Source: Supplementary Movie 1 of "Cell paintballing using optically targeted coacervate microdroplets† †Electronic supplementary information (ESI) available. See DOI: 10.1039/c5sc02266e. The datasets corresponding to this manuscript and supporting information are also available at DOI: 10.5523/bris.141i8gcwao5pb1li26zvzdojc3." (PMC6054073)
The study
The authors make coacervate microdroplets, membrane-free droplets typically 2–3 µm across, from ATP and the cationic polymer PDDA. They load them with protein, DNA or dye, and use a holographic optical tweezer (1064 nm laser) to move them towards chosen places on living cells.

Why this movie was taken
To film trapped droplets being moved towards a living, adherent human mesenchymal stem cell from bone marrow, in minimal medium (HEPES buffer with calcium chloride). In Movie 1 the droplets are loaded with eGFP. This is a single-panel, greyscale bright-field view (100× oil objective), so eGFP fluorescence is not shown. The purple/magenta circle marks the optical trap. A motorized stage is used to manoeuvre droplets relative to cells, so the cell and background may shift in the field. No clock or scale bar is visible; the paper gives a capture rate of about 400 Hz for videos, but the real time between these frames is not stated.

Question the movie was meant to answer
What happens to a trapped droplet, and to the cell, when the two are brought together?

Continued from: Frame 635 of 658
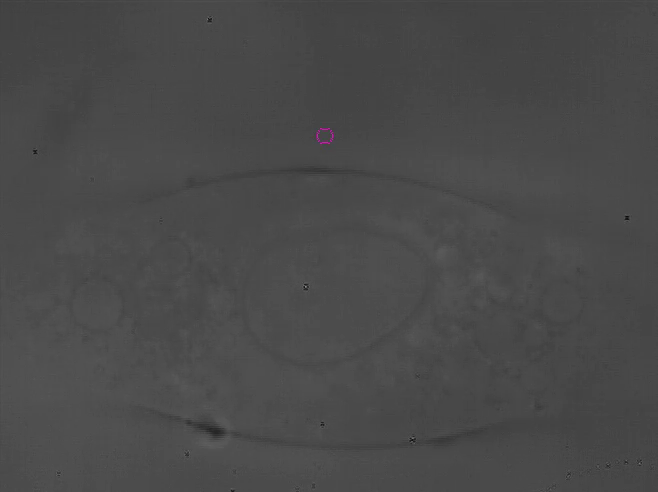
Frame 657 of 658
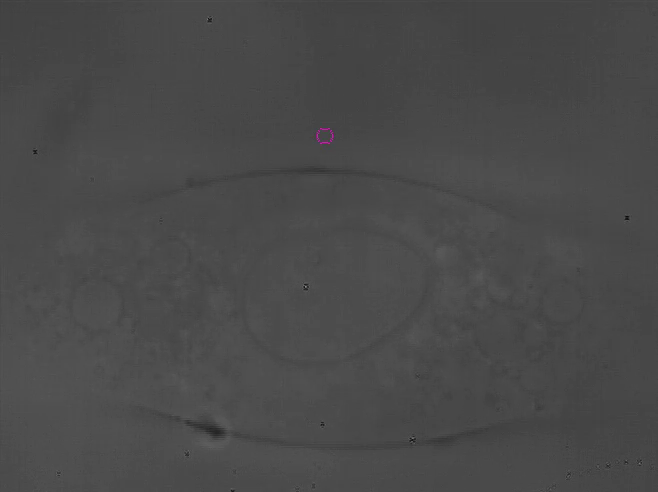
The cell and its coacervate coating have settled into a state that does not visibly change. Both margins, the oval nucleus and the far-margin patch keep their positions, and the merged film remains a faint dark thickening on the near margin, neither beading up, detaching nor shedding a visible vesicle into the cytoplasm. A liquid that has come close to its wetting balance, held by the PDDA–glycan contacts proposed earlier, would behave this way, although a thin film could still creep or be internalised below what bright-field resolves.

A small body inside the nucleus, possibly a nucleolus, and the round body at one end become slightly clearer, while the body at the other end loses its pale interior. These opposite changes fit a small further focus drift.

The movie therefore supports contact, wetting, lasting attachment and probable droplet fusion, with no visible rounding, retraction or engulfment. Polycations can damage membranes in other systems, so this short view does not rule out later harm, and eGFP entry remains untested.

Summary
ATP–PDDA coacervates are liquids without a membrane, so surface tension keeps them round until adhesion to something else outweighs it. The laser held each droplet while the stage carried the adherent stem cell to it; real time is not stated, so timing is by frame number.

The first droplet reached the margin by about frame 181, flattened by frame 203 and left the trap with the cell by frame 229. The second met the cell around frame 407, flattened at about frame 433 and left the trap by frame 461. The third overlapped that film at frame 533 and was part of a single, higher-contrast lens by about frame 537. Many contacts between PDDA and anionic cell-surface glycans probably drive this wetting and anchoring. In lipid vesicles, raising the opposite charge likewise takes coacervates from weak adhesion to thin lenses and complete wetting (PMC9354246).

By frame 657 only a faint thickening remained. The nucleus stayed intact, and the distance between the cell's margins was essentially the same as at frame 205, so the cell neither rounded up nor retracted.

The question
The movie partly answers it. The droplet's fate is clear for early events: after contact it stays round briefly, spreads into a lens (frames 181–205 and 407–461), then travels with the cell instead of remaining in the trap (frames 229 and 461). Probable fusion with existing film appears at frames 533–537.

The cell's side is less complete. It stays spread and forms no visible cup, ruffle or protrusion through frame 657, but bright-field cannot show eGFP entry, small-scale uptake or subtle membrane damage. Peptide coacervates enter HeLa and HepG2 cells with actin remodelling and filopodia-like protrusions (PMC11558145), whereas lipid vesicles can engulf coacervates with no actin at all (PMC9354246), so the absence of a cup does not exclude uptake. Fading of the film coincides mostly with refocusing and does not demonstrate it either. In the companion movie that file order identifies as the unloaded-droplet test, a trapped droplet also leaves the trap and stays at the cell edge, so attachment does not need eGFP; the authors' caption draws the same conclusion. There it remains a compact, later lumpy body just inside the cell outline and not a thin lens, perhaps because of a different height or view.

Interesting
1. The first film's fate. It could be followed as a darker stretch of margin to about frame 423, four to five droplet diameters from the second landing site, so fusion of those two is unlikely. No distinct first film appears at its expected site by frame 657. It may have thinned, been internalised or lost contrast. I am fairly sure of the separation, but not of the cause. Dual-labelled PDDA and eGFP with confocal stacks would test this.

2. The pause before spreading. All three droplets overlapped the cell or film while round, then flattened abruptly. The pause was roughly 20 to 25 frames on the cell but only about 5 on existing film, as if liquid meeting liquid faced a smaller barrier. Water drainage or the cell's hyaluronan and glycan coat may be that barrier. Confidence is moderate, because three contacts are few, pressing speeds differed and height differences could mimic a delay. Side-view imaging, controlled pressing, enzymatic glycan removal and varied salt would help.

3. Patches on the margin. Dark patches on the far margin, and a thickening near the second landing site, predate those contacts, and a small bump appears on the near margin by about frame 600. They may be other coacervates, particles or cortical folds; confidence is low. PDDA, membrane and actin labels would distinguish these.

